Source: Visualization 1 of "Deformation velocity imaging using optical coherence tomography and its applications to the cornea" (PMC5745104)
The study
The authors use line-field optical coherence tomography (OCT) to image human donor corneas non-invasively through the glass wall of a vial, and develop ways to measure changes in corneal thickness and internal motion.

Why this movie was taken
It is the structural imaging series for one cornea, long stored in tissue culture medium (which swells corneas), then moved to hypertonic 20% dextran in water. Histology of such corneas showed an abnormal residual epithelium and no intact endothelium. No dye is used: each frame is one OCT cross-section (B-scan), and grey level shows scattered signal (darker appears to be stronger). Red lines are the automated graph-search segmentation of the anterior and posterior corneal interfaces. Container interfaces also give strong signals, and folded interface signals can appear as artefact lines. The cornea hangs from a suture with a weight, so it can shift as a whole. Images were taken every minute for the first 40 to 60 min, then every 10 min; the printed clock (h:min:s) runs to 18:31:45. Scale bars 500 µm on both axes.

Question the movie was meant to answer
Does the thickness of the cornea change over time in the dextran solution and, if so, how and how fast?

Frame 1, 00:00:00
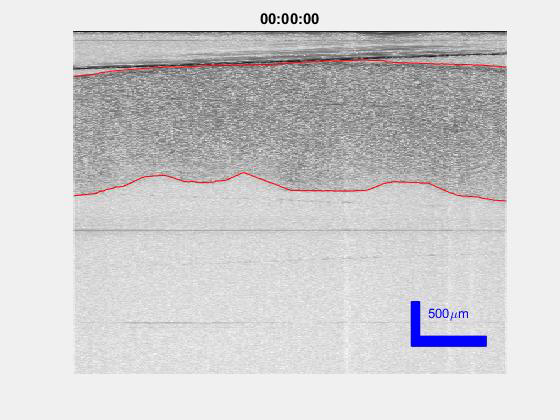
The cornea here is grossly waterlogged: it measures roughly 1.2 to 1.4 mm from anterior to posterior surface against the scale bar, more than twice the 0.5 to 0.6 mm typical of a living human cornea. Most of that is stroma, layered collagen fibrils held apart by negatively charged proteoglycans, with sparse keratocytes. Those fixed charges draw in ions and water, so stroma always tends to swell. In life the epithelium and endothelium limit water entry, and endothelial ion transport draws fluid back out. In this series, histology found an abnormal residual epithelium and no intact endothelium, so water content should be set largely by passive osmotic and swelling forces.

The stroma scatters throughout its depth as coarse speckle, consistent with swelling that has disordered fibril spacing, though individual lamellae are not resolved. The anterior surface is smooth and lies almost against the vial wall, while the posterior surface undulates. Such posterior folds are usual in swollen corneas, because the interwoven anterior lamellae resist expansion; part of the waviness may be segmentation error where the deep signal fades.

The experiment asks whether 20% dextran, whose large molecules enter stroma slowly, can draw this water out, and how fast. One frame cannot show that yet.

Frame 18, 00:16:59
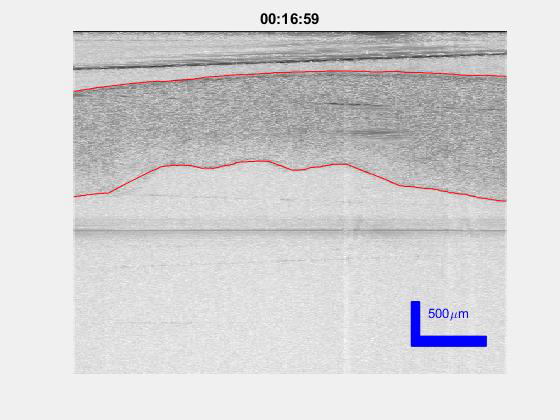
The cornea is losing water quickly to the dextran bath, and the loss begins at its back. Averaged across the section it thins from about 1.3 to 1.1 mm in 17 minutes, roughly 13 µm per minute, while the centre falls to about 1.0 mm. Some two thirds of that central fall comes between 6 and 12 minutes, as the posterior folds shift and the back surface becomes a broad arch, so movement or bending probably adds to it.

A companion velocity series of this cornea shows where the tissue shrinks. At the start nearly all of the compaction lies in the posterior quarter, whose back moves toward the front at about 5–6 µm per minute. By 17 minutes it reaches mid-depth, but the anterior half still hardly shrinks, although the cornea has drawn away from the glass since about 11 minutes and fluid lies in front of it. Water therefore probably leaves by osmosis through the posterior face, which lacks intact endothelium, faster than large dextran molecules enter. Residual epithelium and interwoven lamellae could hold back the front; in other corneas oedema is also greatest in the posterior third (PMC5493790).

The sharper streaks within the stroma move differently from the tissue around them, so they are probably folded container signals, not lamellae.

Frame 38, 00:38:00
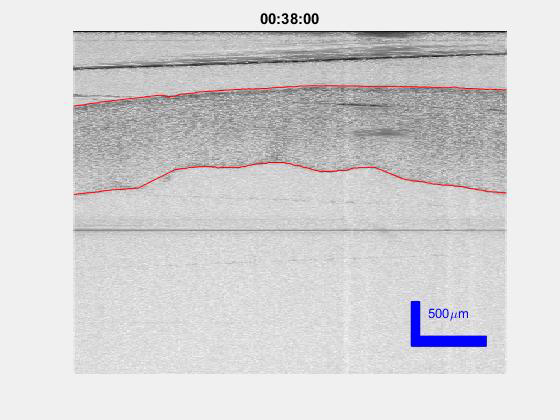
The cornea is still dehydrating, more slowly, and the drying zone spreads forward from its back. Its centre thins from nearly 1.0 mm to about 0.85 mm in 21 minutes, or 6–7 µm per minute, with most of this loss in the first half. The companion velocity series shows the posterior quarter's share of the shrinkage falling from about 60% to 20%, while the anterior half's rises from almost none to about 40%. The back of the stroma has probably compacted first, so water is now drawn from deeper within the tissue. Slowing is expected as collagen fibrils crowd together: rising fixed-charge density raises the swelling pressure, tighter packing resists flow, and water has farther to travel. Gradual dextran entry could also weaken the osmotic gradient.

The thicker flanks now lose more than the centre, roughly 0.2 mm, reversing the earlier pattern, perhaps because wetter stroma resists less. The anterior surface recedes about 150 µm from the glass while the central posterior surface hardly moves, but whole-cornea movement could contribute.

The posterior folds persist and drift sideways together, so they are probably real tissue relief carried by a shifting cornea. The internal streaks hold nearly the same depth as the anterior surface recedes, as expected of container artefacts.

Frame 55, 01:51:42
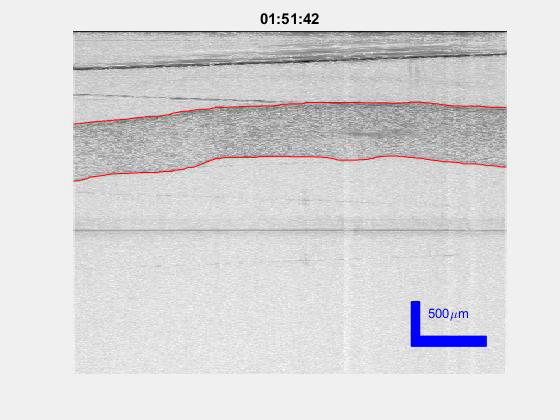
The cornea keeps dehydrating and nears a living cornea's thickness, now by compacting through most of its depth. The centre thins from about 0.85 to 0.58 mm, slowing from roughly 6–7 µm per minute before 00:52 to under 2 after 01:22. In the companion velocity series the anterior half supplies about half of the shrinkage near 00:52 and somewhat more than half after 01:10. The front of the stroma thus gives up its water last, after the back has compacted.

Regional differences also largely even out. The flanks, about 1.0–1.1 mm at 00:38, lose more and finish near 0.61–0.65 mm. This supports the earlier idea: the drier centre's higher swelling pressure resists further loss, so wetter tissue catches up. Reaching normal thickness reflects passive water removal, not recovered endothelial pumping.

The posterior folds flatten, leaving a shallow undulation and a step. A gentler slope appears in the anterior surface near that step, so the thinner cornea is probably bending there as a sheet, perhaps under suture load.

The receding anterior surface meets the fixed superficial streak, which disappears, and uncovers a faint line continuing through the fluid; this strengthens the container-artefact reading.

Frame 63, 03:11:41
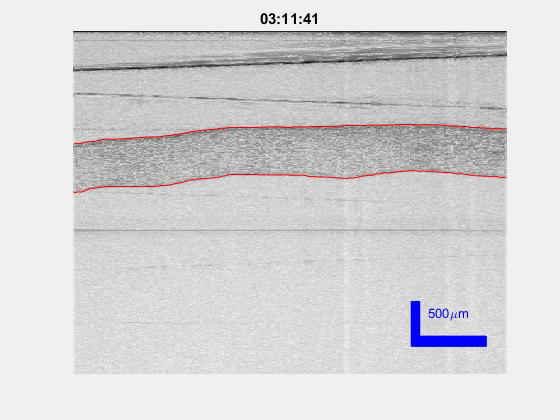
The cornea has almost stopped losing net water and is approaching a balance. Its centre thins from about 0.59 to 0.54 mm by 02:21, then changes little to 03:11, within measurement error. The flanks lose slightly more, from about 0.63–0.65 to 0.53–0.55 mm, so the tissue is now nearly uniform. The likely cause is that the compressed stroma's swelling pressure has risen to offset the bath's osmotic pull. Slow dextran entry could also erode that pull, and a plateau alone cannot separate the two.

The cornea also moves as a whole: both surfaces travel 0.2 mm or more away from the glass and keep drifting after thinning stalls. The wider fluid gap therefore reflects mainly shifting of the suspended tissue, not dehydration. The two surfaces now bend in parallel at the step, supporting sheet-like bending.

The oblique line holds its depth and ends up entirely in fluid in front of the cornea, so it is not a lamella.

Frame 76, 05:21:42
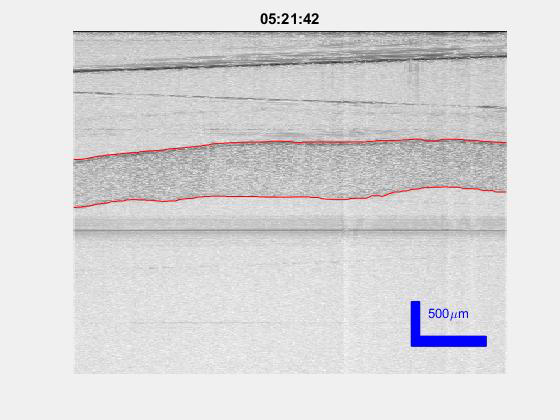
The cornea's net drying has stopped, and a very slight re-uptake of water may be starting. The traced thickness of its middle region rises from about 0.54 to roughly 0.6 mm, mostly after 04:11, while the flanks stay near 0.52–0.55 mm. That local jump is too fast to be mainly water uptake. The companion velocity series shows the back of the stroma separating from the front at only about 3 nm per second from 04:21, in middle and flanks alike, which would add about 0.01 mm. Most of the jump is probably a relocated trace on a faint posterior boundary, or thicker tissue moving into the section. The weak expansion is close to noise, but its sign would fit slow dextran entry: as the large molecules diffuse into the stroma, the osmotic difference shrinks and proteoglycan swelling pressure can draw water back in.

The whole cornea keeps drifting away from the glass: its anterior surface moves about 0.14–0.18 mm, more shift than shrinkage. Most streaks now in front of it hold their depth as it recedes, so they are probably artefacts. One faint band, 0.3–0.4 mm ahead, instead follows the surface at a constant distance, as a ghost reflection or an attached film would.

The stroma's signal becomes paler and more even. Dextran could do this by matching the refractive indices of fibrils and fluid, but weaker OCT sensitivity at greater depth could too.

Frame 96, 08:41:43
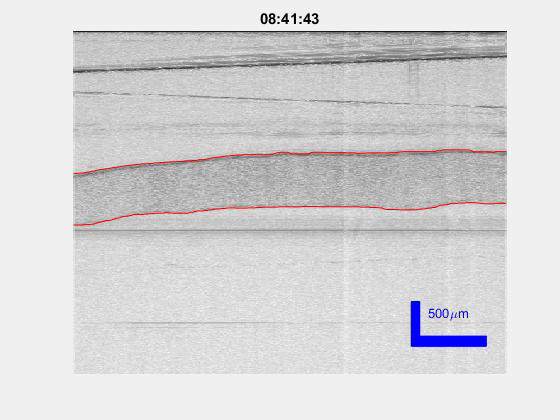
The cornea passes from near-balance into slow re-uptake of water, mainly in its flanks. They thicken from roughly 0.52–0.55 to 0.55–0.59 mm, while the tissue at mid-field stays near 0.6 mm or thins slightly. The structural gain is only a few hundredths of a millimetre, barely above segmentation error, but the companion velocity series supports it. The back and front of the stroma separate at only about 1 nm per second until about 07:20, then at about 4 nm per second, or 0.25 µm per minute, rather faster in the flanks than in the middle. Slow dextran entry, weakening the bath's osmotic pull, could cause this, though neither series shows dextran.

The thick patch beside the posterior step stays about 0.63 mm thick as the step drifts some 0.3–0.4 mm sideways, and other relief shifts less in the same direction. Thickness at a fixed place therefore partly reflects which tissue has moved into view, rather than local swelling.

The suspended cornea still recedes from the glass, by about 0.10–0.15 mm, but more slowly, and tilts slightly. Stromal speckle alternates between coarse and smooth, so it gives no clear support to progressive index matching.

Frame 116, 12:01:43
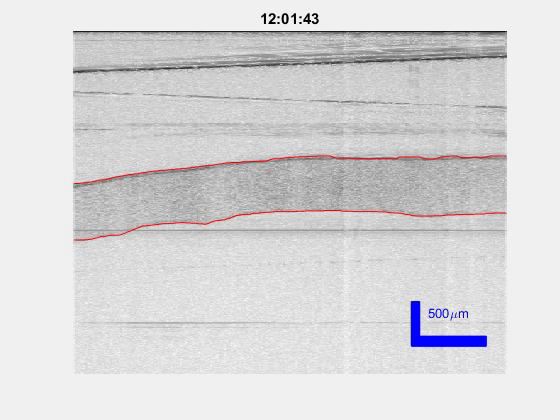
The cornea is probably taking water back up very slowly, mainly in its flanks. They thicken gradually from about 0.56–0.57 to 0.62–0.63 mm, while the middle holds near 0.59 mm. After their low of roughly 0.53–0.55 mm at 03:11, this continuing rise favours re-swelling over a strictly stable balance. Slow dextran entry remains a plausible cause, because proteoglycan swelling pressure would then meet less osmotic resistance, but the movie does not show dextran itself.

The two main posterior relief features drift sideways together by roughly 0.1 mm. The tissue beside both features thickens even when followed with this drift, so lateral shift alone does not explain the gain. On one flank, though, the posterior surface crosses a fixed container line that may have briefly captured the segmentation, so that gain is less certain.

The suspended cornea still moves away from the glass, by about 0.05 mm over most of its width and 0.11 mm at the lower flank, so it is tilting further.

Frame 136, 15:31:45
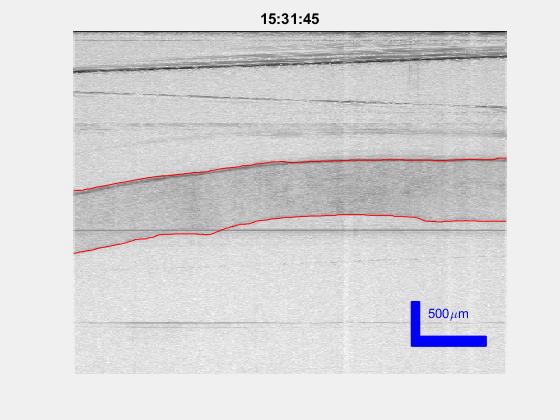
The cornea is still slowly re-swelling, and the flanks take up most of the water. They thicken from about 0.62–0.64 to 0.66–0.70 mm over three and a half hours, near 0.25 µm per minute, while the middle gains only about 0.01 mm, within error. Since the low at 03:11 the flanks have gained over 20%. A change in refractive index from dextran entry should alter optical thickness by only a few percent, so real water uptake is more likely.

Flanks thicker than the centre were also seen early in drying, so regional differences in how readily stroma swells, perhaps in lamellar architecture or bending load, may be re-emerging.

The posterior surface beside the step passes below the fixed container line, and the outer flank lies well clear of it. This makes the gain questioned earlier more credible, although the shelf just beneath the line remains uncertain.

The cornea also tilts: its anterior surface recedes about 0.08 mm at the deeper flank but 0.03 mm at the other.

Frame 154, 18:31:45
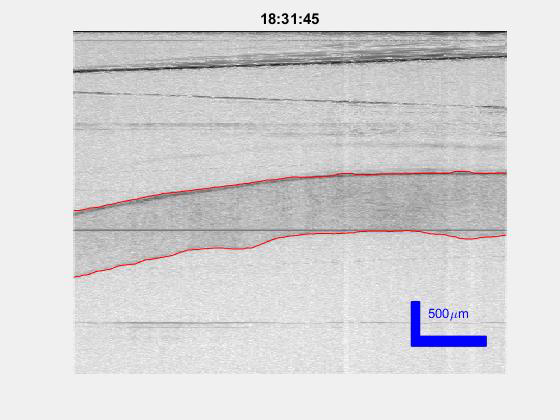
The cornea keeps re-swelling slowly, and the middle now joins the flanks. Followed with the posterior relief, which drifts about 0.27 mm sideways, its thin crest thickens from roughly 0.60 to 0.63 mm. The flanks gain 0.01–0.05 mm, reaching about 0.66–0.73 mm. The crest meets the fixed container line only at the end, after most of its gain, so boundary capture alone is unlikely to explain it. Broad uptake fits a falling osmotic pull, probably from dextran entering the stroma. Over the whole series, fast thinning to about 0.54 mm within three hours gives way to slow, partial recovery.

The suspended cornea recedes 0.15–0.22 mm, fastest in the last half hour. Thickening does not speed up with it, so this is shifting and tilting.

The faint band ahead of the anterior surface still keeps its distance of 0.3–0.4 mm while the cornea recedes, tilts and re-swells. Such a constant gap favours a ghost reflection of the surface over a loose film.

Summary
The cornea behaves as a passive gel: charged proteoglycans between collagen fibrils draw water in, while dextran outside draws it out. With no intact endothelium reported, pumping is not needed to explain the changes. The swollen tissue starts about 1.2–1.5 mm thick with a folded posterior surface. Its centre thins to about 1.0 mm by 00:17, 0.85 mm by 00:38 and 0.58 mm by 01:52, with the thicker flanks catching up later and the folds flattening. A companion velocity series of this cornea shows the posterior quarter compacting first, the shrinking zone reaching mid-depth by about 00:17, and the anterior half joining from about 00:30. Water therefore probably leaves mainly through the bare back. Slowing fits rising stromal swelling pressure and tighter fibril packing. Thickness bottoms near 0.53–0.55 mm between about 03:11 and 04:20, then slowly rises to roughly 0.63 mm centrally and 0.66–0.73 mm in the flanks by 18:31, probably because dextran enters and weakens the osmotic pull. The suspended cornea also drifts from the glass and tilts. Tilt inflates depth-wise thickness by about 4–5% at the deeper flank by the end, so its gain is somewhat overstated.

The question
Yes, thickness changes, and this movie answers clearly for thinning but only partly for what follows. Averaged across the section, the cornea thins at roughly 13 µm per minute up to 00:17, 8 up to 00:38, and 2–3 between 01:22 and 01:52, losing over half its thickness by 03:11. The centre falls faster at first, partly because the posterior folds shift and arch between 6 and 12 minutes. The frames at 00:00, 00:38 and 03:11 show the large change. Re-swelling is far slower, about 0.25 µm per minute in the flanks (12:01 and 18:31); the velocity series also changes from shrinkage to weak expansion before it ends at 09:11. The nearly level flank thickens too, so tilt alone cannot explain it. Its exact size is uncertain because the posterior boundary is faint, tissue drifts sideways, and there is one cornea without a control.

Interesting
1. The cornea overshoots, then re-swells without visible equilibrium. Dextran entry is plausible (moderate to high confidence in re-swelling, low in cause); bath dilution or proteoglycan changes could contribute. Fluorescent dextrans of different sizes, bath osmolality and tissue water weights would test this.

2. Drying advances from back to front, and the front stays still for about 20 minutes after fluid separates it from the glass (high confidence in the order, moderate in the cause). Residual epithelium or interwoven anterior lamellae could hold it back. Stripping the epithelium, or exposing one face at a time, would separate these. Centre and flank differences could reflect lamellar architecture, proteoglycan content or suture load.

3. A faint band keeps 0.3–0.4 mm ahead of the anterior surface from about 02:00 to the end, whatever the cornea's depth or thickness. A ghost reflection is more likely than a loosened epithelial sheet (low confidence in tissue). Moving the reference arm should shift a ghost differently from tissue; histology taken at that time could confirm a film.

